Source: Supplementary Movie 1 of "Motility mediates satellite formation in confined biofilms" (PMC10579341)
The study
The authors embed single Escherichia coli cells in soft hydrogel, let each grow into a three-dimensional colony, and test how cell-surface structures (such as flagella, fimbriae and exo-polysaccharides) and gel density affect colony shape and expansion. They combine imaging with a lattice growth model.

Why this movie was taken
It is one of five time-lapse movies of growing colonies. Cells carry a plasmid with IPTG-induced yellow fluorescent protein, shown in yellow, so the signal marks the bacteria. Imaging is wide-field fluorescence on an inverted microscope with a 20x air objective, chosen over confocal to reduce bleaching and photo-toxicity, so out-of-focus light is included. One frame every 50 min, 14 frames, single panel. No clock or scale bar is visible in the frames seen, and the age of the colony at the first frame is not given. The caption does not state strain, medium or gel density; probably the wild-type MG1655 parent in about 0.3% agarose at 37 °C, but this is unsure.

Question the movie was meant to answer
How do the size, shape and outline of a colony embedded in gel, and the gel area around it, change over time?

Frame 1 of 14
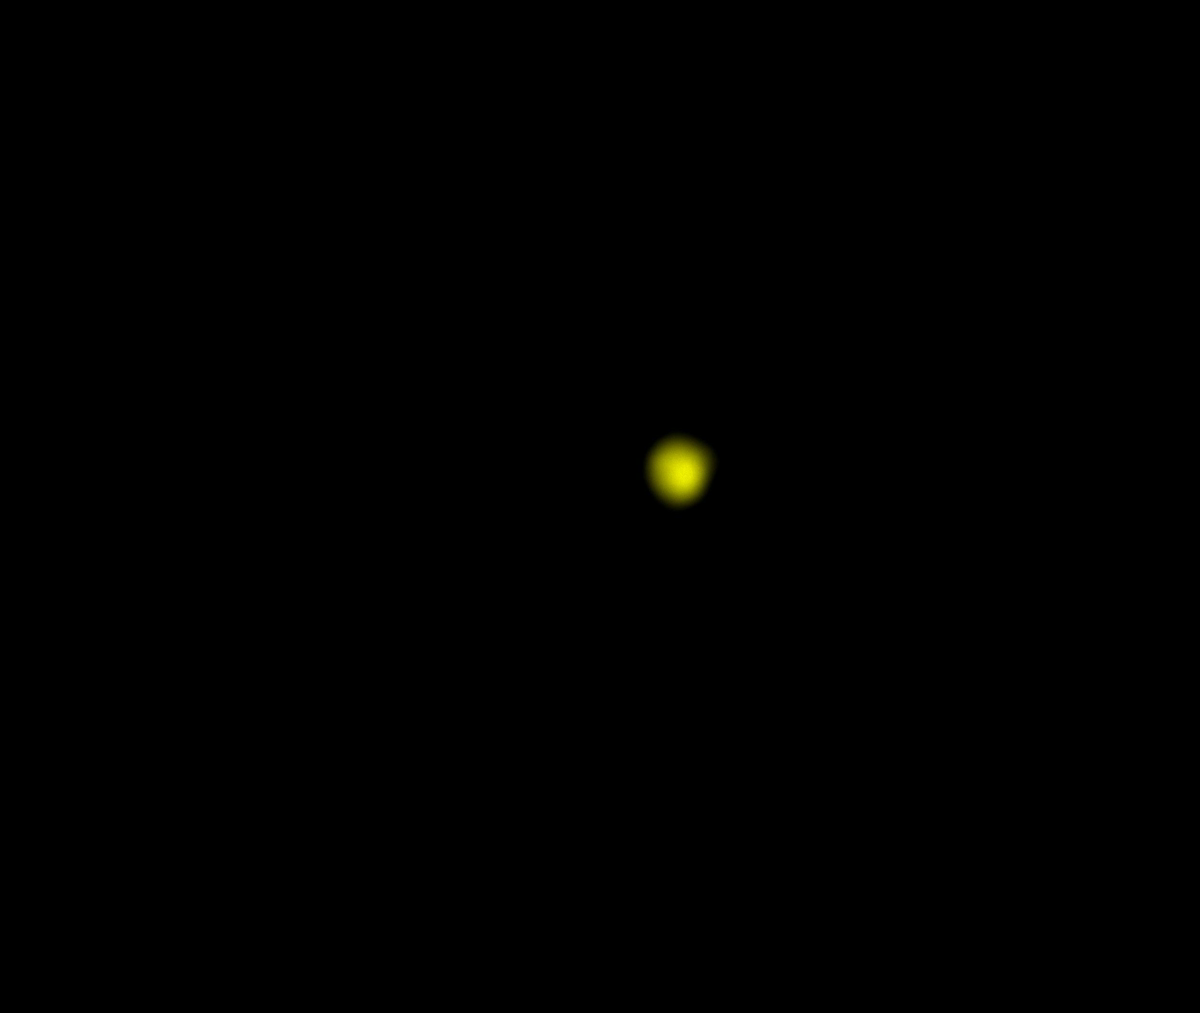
The system is a clone of *E. coli* growing inside soft hydrogel, founded by one trapped cell. Its parts are the rod-shaped cells, the surface structures through which they touch (flagella, fimbriae, exo-polysaccharides), the polymer mesh around them, and the nutrients and oxygen diffusing in from outside. In such colonies, daughters generally stay where they are born, so each division pushes on neighbours and must displace or open the gel. As a colony thickens, outer cells usually consume nutrients first, and growth shifts toward the rim. The movie asks how this balance of division, cohesion and gel resistance sets the colony's size and outline.

The clone is already a compact multicellular mass when filming starts, because its YFP forms one continuous body with no separate cells or satellite clusters detectable in the surrounding gel. It is nearly round, so past expansion was probably similar in most directions, but a faint shoulder on one flank hints at slightly uneven growth or local gel weakness. YFP is strongest close to the centre, shifted slightly toward the shoulder's side, and fades outward; in wide-field this mostly reports a thicker stack of cells there, so it cannot show which cells are most active, and the soft edge may hide fine roughness.

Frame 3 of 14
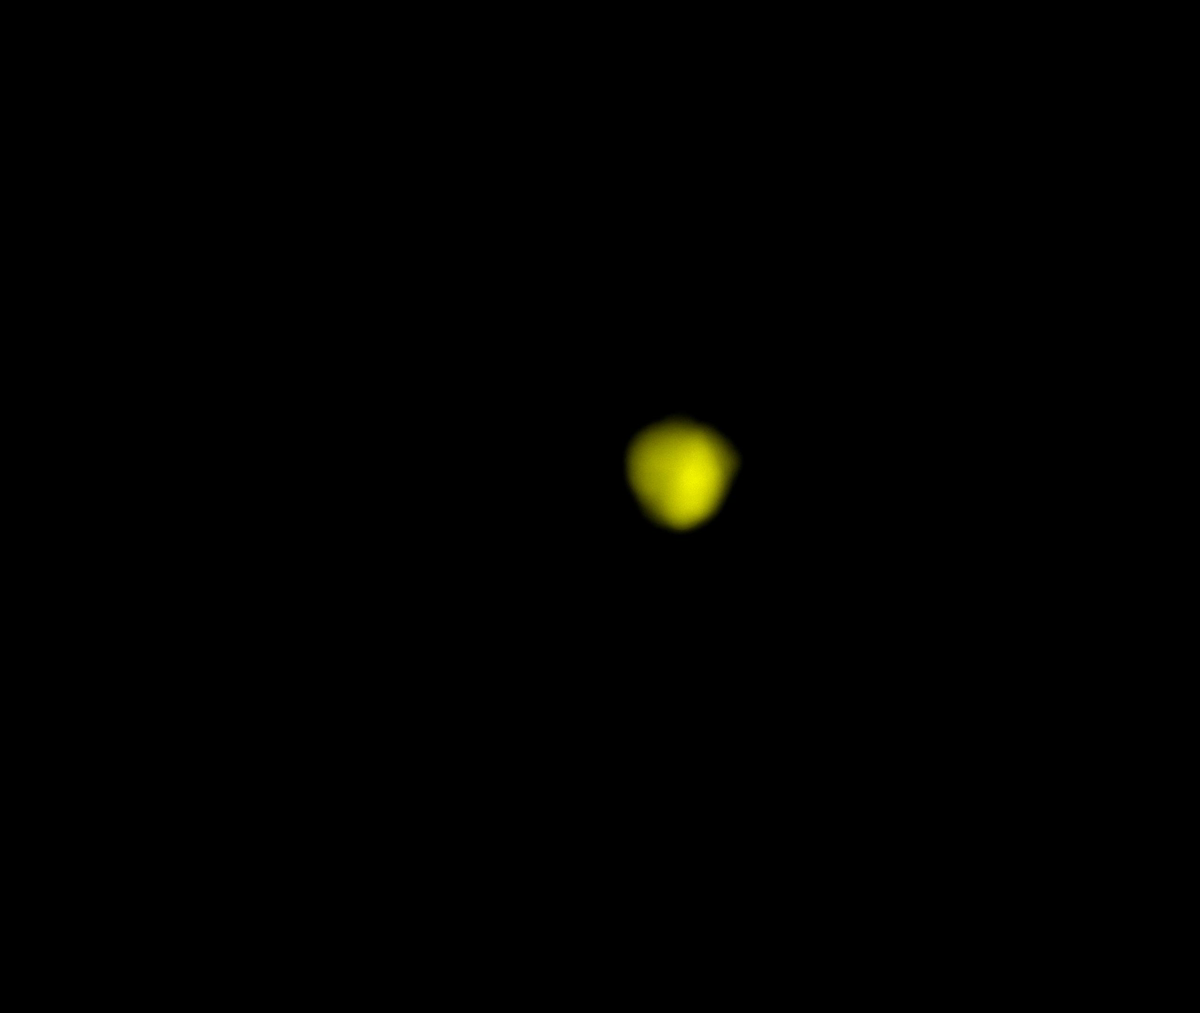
The clone keeps dividing and forces the gel open on all sides: its YFP outline widens by roughly 60% over the 100 minutes, with every flank advancing. The width gained is similar in each 50-minute step, so growth relative to the colony's size is slowing. If depth grew in proportion, volume rose about fourfold, or two doublings. That is slow for *E. coli* in rich broth at 37 °C, but in glucose minimal medium a related *E. coli* strain doubles only about hourly even in shaken liquid (PMC10958774). The medium is not stated here, so most cells could still be dividing, and this rate alone does not confine growth to an outer layer.

Expansion is no longer even. The shoulder has persisted and sharpened into a blunt corner between flatter flanks, probably because cells keep pushing into weaker or cracked gel there. The strongest YFP stretches into a band along one side, that of the shoulder, suggesting overlapping lobes or a thicker cell stack. No separate cells appear in the surrounding gel, so the clone still spreads as one cohesive body.

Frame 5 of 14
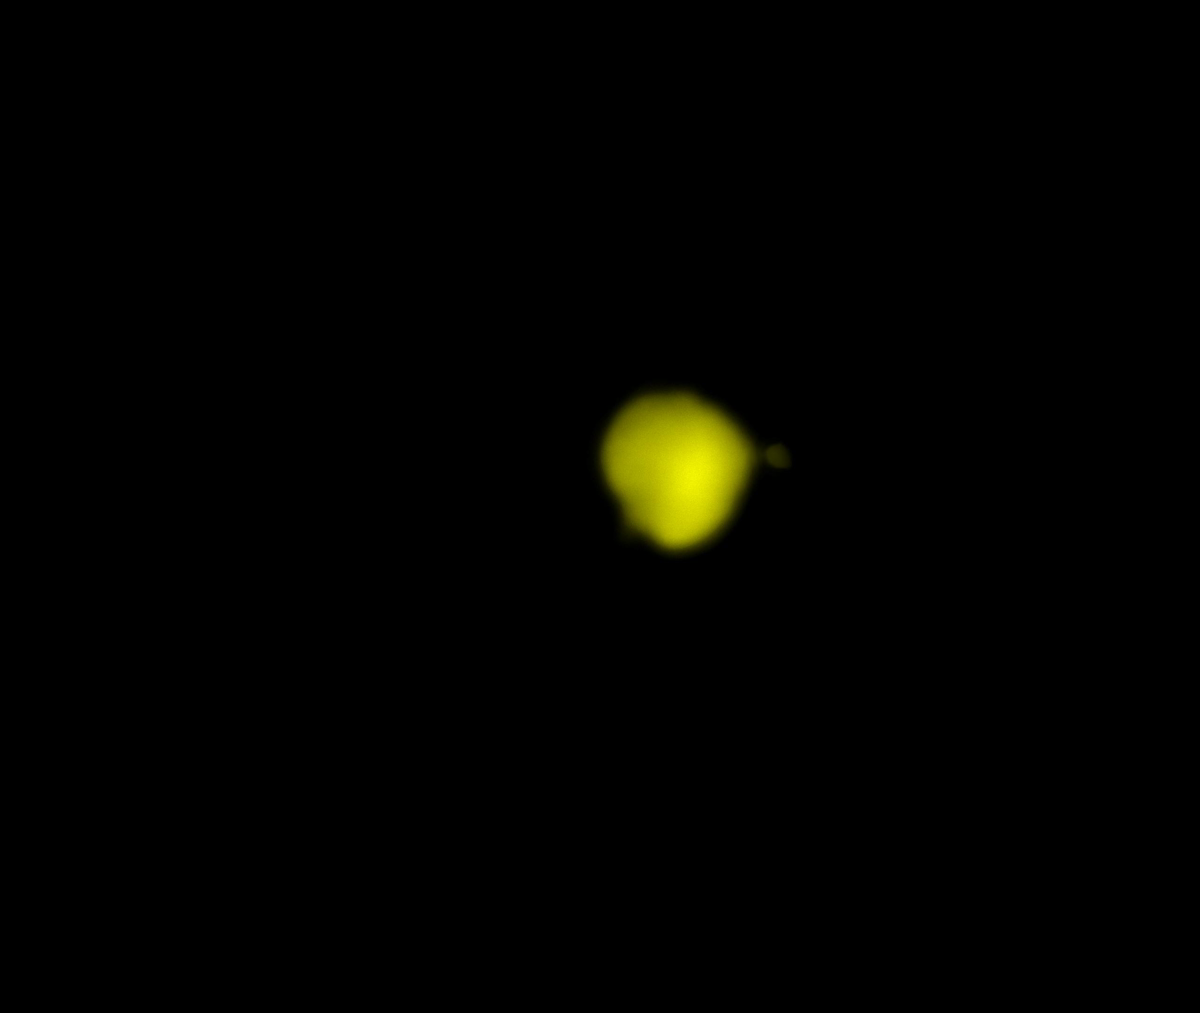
The clone still grows outward on all sides, but it has now also broken out locally through the gel. A faint, sharp-edged YFP patch, about a sixth of the colony's width, lies beyond the blunt corner, joined to it by a dim bridge. It was not detectable 50 minutes earlier, and a few stray cells could hardly have divided into a patch that size so fast. Probably growth pressure opened a crack and squeezed a thin sheet of cells through; swimming into a fluid-filled gap is also possible, and so is a dim patch that was below the display's floor until focus shifted. This strengthens the weak-gel explanation for the corner and ends the single compact body I described earlier. A second faint spur grows from a bulge on the opposite lower flank, so the gel probably yields at more than one site.

The main body widened by about 40–50%, implying roughly threefold more volume if depth kept pace, against about fourfold before. Its near-constant width gain per step could come from growth in an outer layer.

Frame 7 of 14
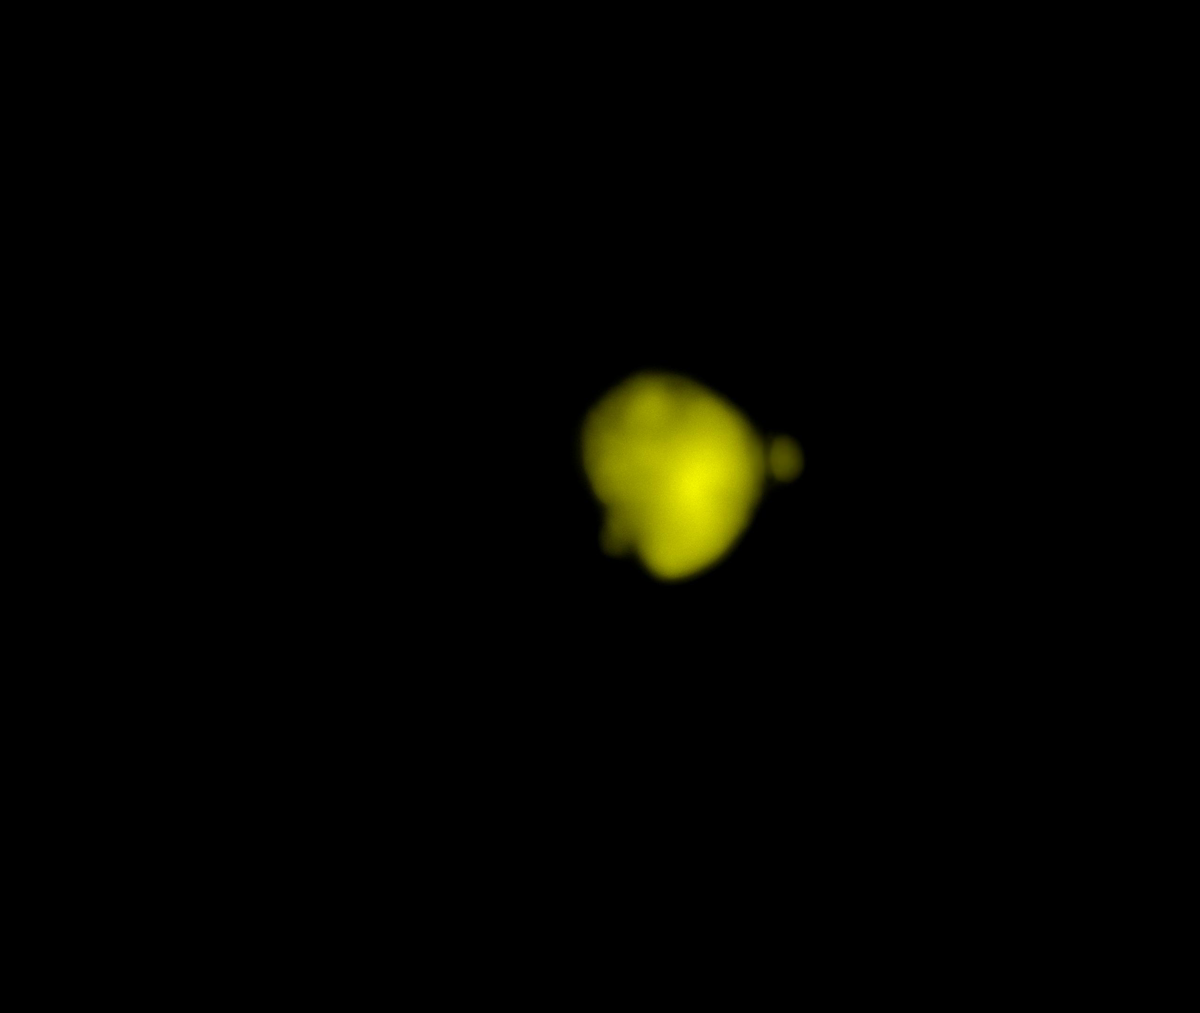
The clone still expands on every flank, but its breakouts now grow faster for their size than the main body. The patch beyond the blunt corner covers roughly three times its former area and gives stronger YFP relative to the main body, so its cell layer has probably thickened, unless it came into better focus. Its cells lie next to fresh gel on most sides, so they are probably well fed and dividing, though more cells squeezed through the crack could also contribute. The patch lengthened mainly along the colony's edge, as a lens spreading in a gel crack might. The opposite spur has swollen into a rounded lobe, with a cleft where gel probably still separates it from the main body.

A brighter knob appeared near the upper flank in the last 50 minutes, probably another lobe above or below focus, rather than locally raised YFP expression.

The main body grew about 27% along its long axis and 17% across, or roughly 1.8-fold in volume if depth kept pace. Its long axis gained as much in each 50-minute step as before, but the gain in width has nearly halved. The edge therefore advances steadily along one direction and has slowed along the other, where uneven gel resistance or nutrient supply could be holding it back.

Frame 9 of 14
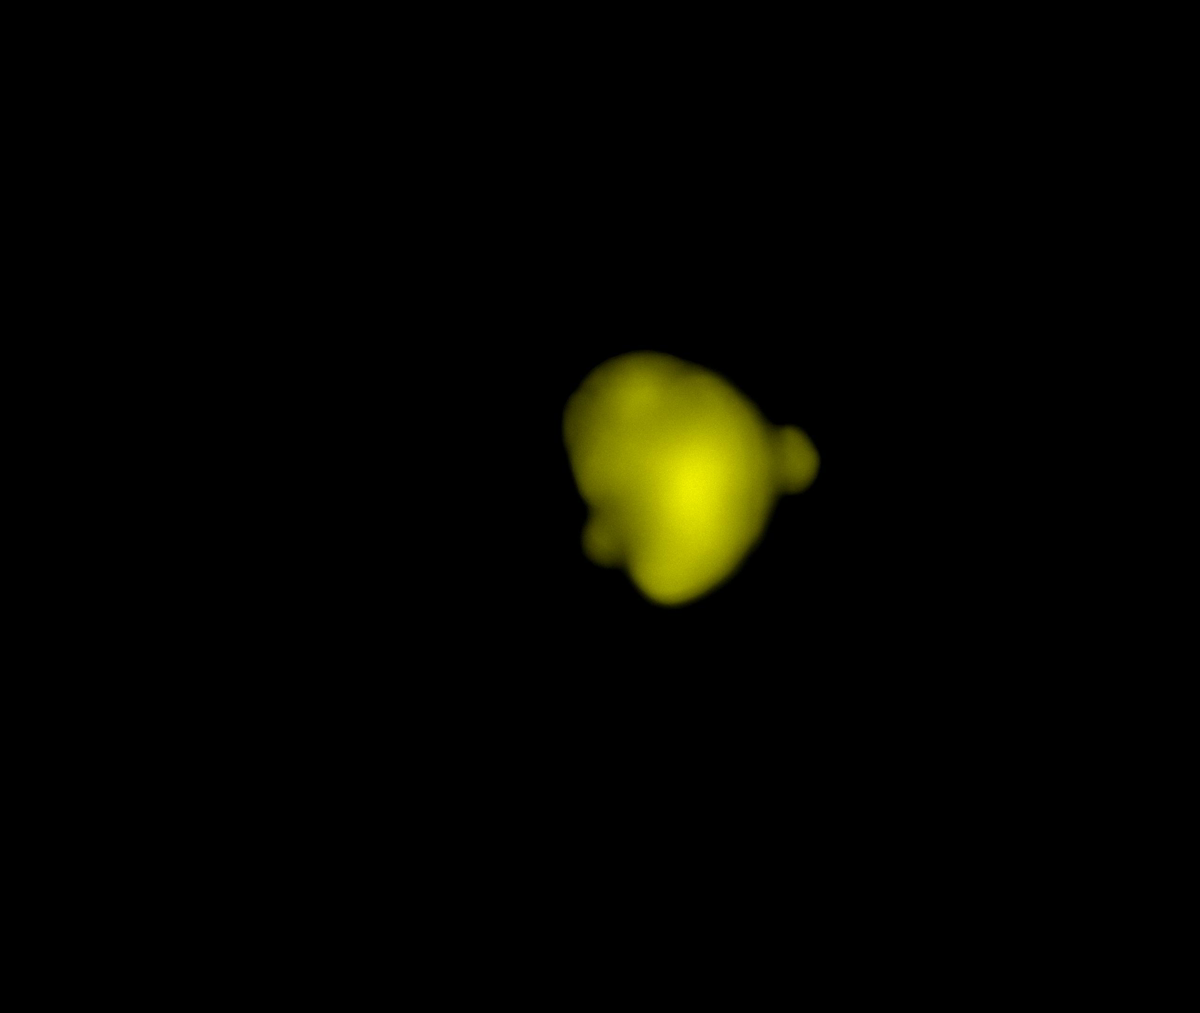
The clone is drawing its breakout back into one connected body while still advancing on every flank. The patch beyond the blunt corner was still set off by a dim cleft 50 minutes ago. Now a broad YFP neck joins it to the main mass, probably because cells on both sides divided and filled or split the gel between them. Cells overlapping at another depth, blurred together in wide-field, could look similar. The patch covers nearly twice its former area, against about 1.4-fold for the main body, so breakout cells still gain ground faster for their size.

The opposite lobe also pushed outward and its cleft persists, so gel probably still resists there. The upper knob is fainter than 50 minutes ago but still distinguishable, and a slight notch marks the nearby edge, suggesting further uneven gel yielding.

The main body grew about 20% across, perhaps 1.7-fold in volume. Its gain was similar in both steps, so the front shows no progressive slowdown, as expected if a layer of roughly constant depth does the growing.

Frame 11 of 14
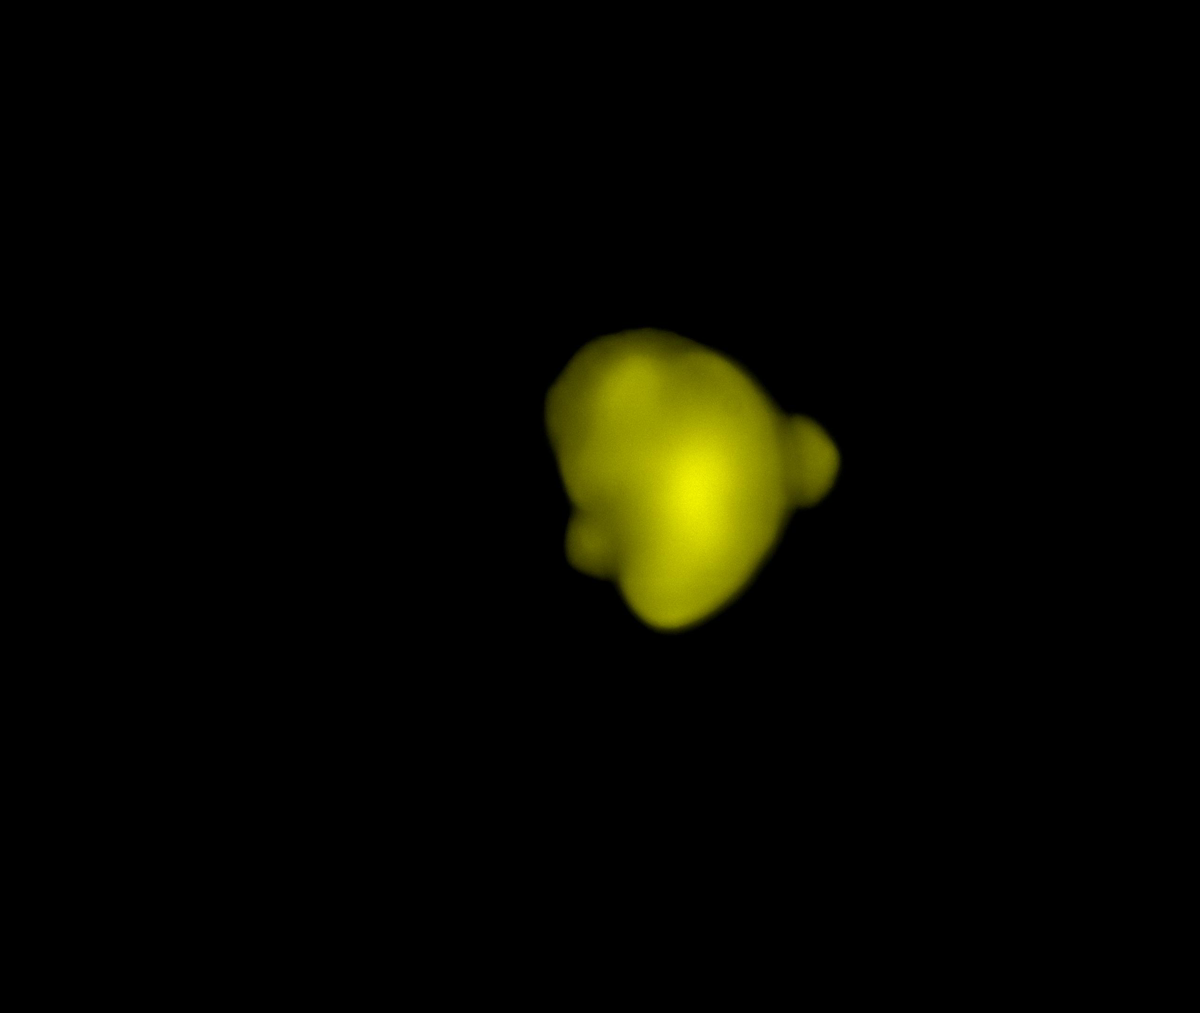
The clone keeps advancing as a front moving at a similar pace in most directions, which is what division in a nutrient-fed outer layer would produce. The upper edge, the lower tip and the end of the breakout beyond the blunt corner all moved out by roughly similar distances, the left flank somewhat less. The main body grew about 15–20% across, or roughly 1.6-fold in volume if depth kept pace, while its brightest YFP region stayed nearly in place.

The breakout covers about 1.6–1.7 times its former area, against 1.4-fold for the body. Its tip is no faster than the main front, so its relative lead can come from small size alone; I need no longer invoke better-fed cells. Its neck broadened too.

At the opposite lobe, both notches moved outward with the edge, so cells are probably filling the cleft's base while gel still holds back its mouth. The upper knob's YFP is now broader and brighter relative to the main body, probably a lobe growing at another depth.

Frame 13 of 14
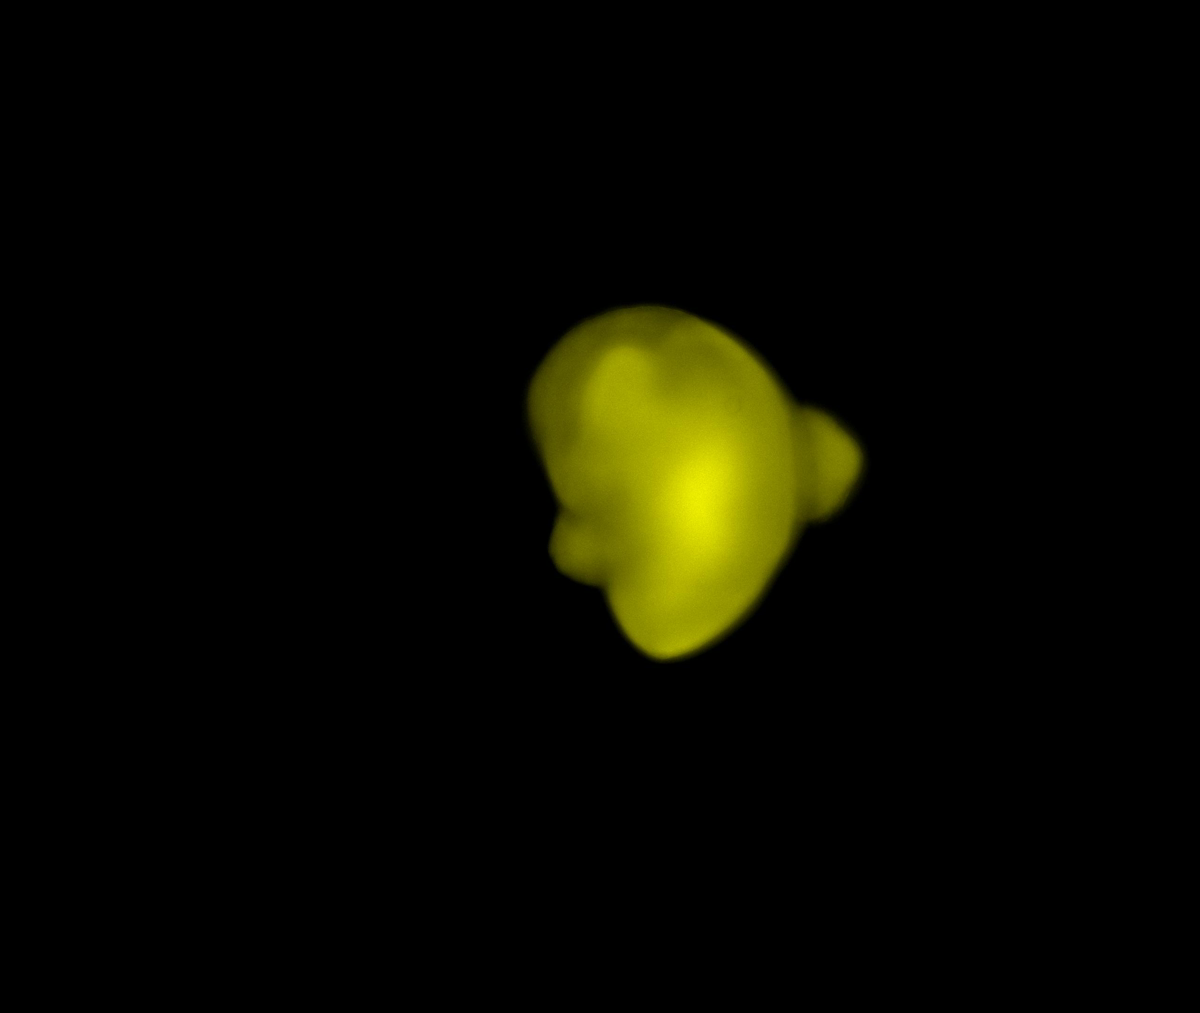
The clone keeps expanding at a steady pace, with no sign yet that its growing rim is running short of nutrients or being stopped by gel. The main body gained about 13–17% across, similar in each 50-minute step, or roughly 1.5-fold in volume if depth kept pace. Growth remains slightly uneven, greatest along the long axis between upper edge and lower tip.

The breakout's area grew about 1.45-fold, against 1.3-fold for the body, so its relative lead is shrinking as expected when fronts of similar speed start from different sizes. Its tip has sharpened into a blunt corner, possibly following weaker gel. Its attachment broadened, but a dimmer YFP seam persists, suggesting a thinner cell stack there. The opposite lobe's notches again moved out with its edge, while the upper left outline became rounder, as dividing cells probably fill small irregularities.

The upper knob faded and then returned sharper and larger; focus shifts probably explain its earlier apparent blending too, though its net enlargement still fits an out-of-plane lobe.

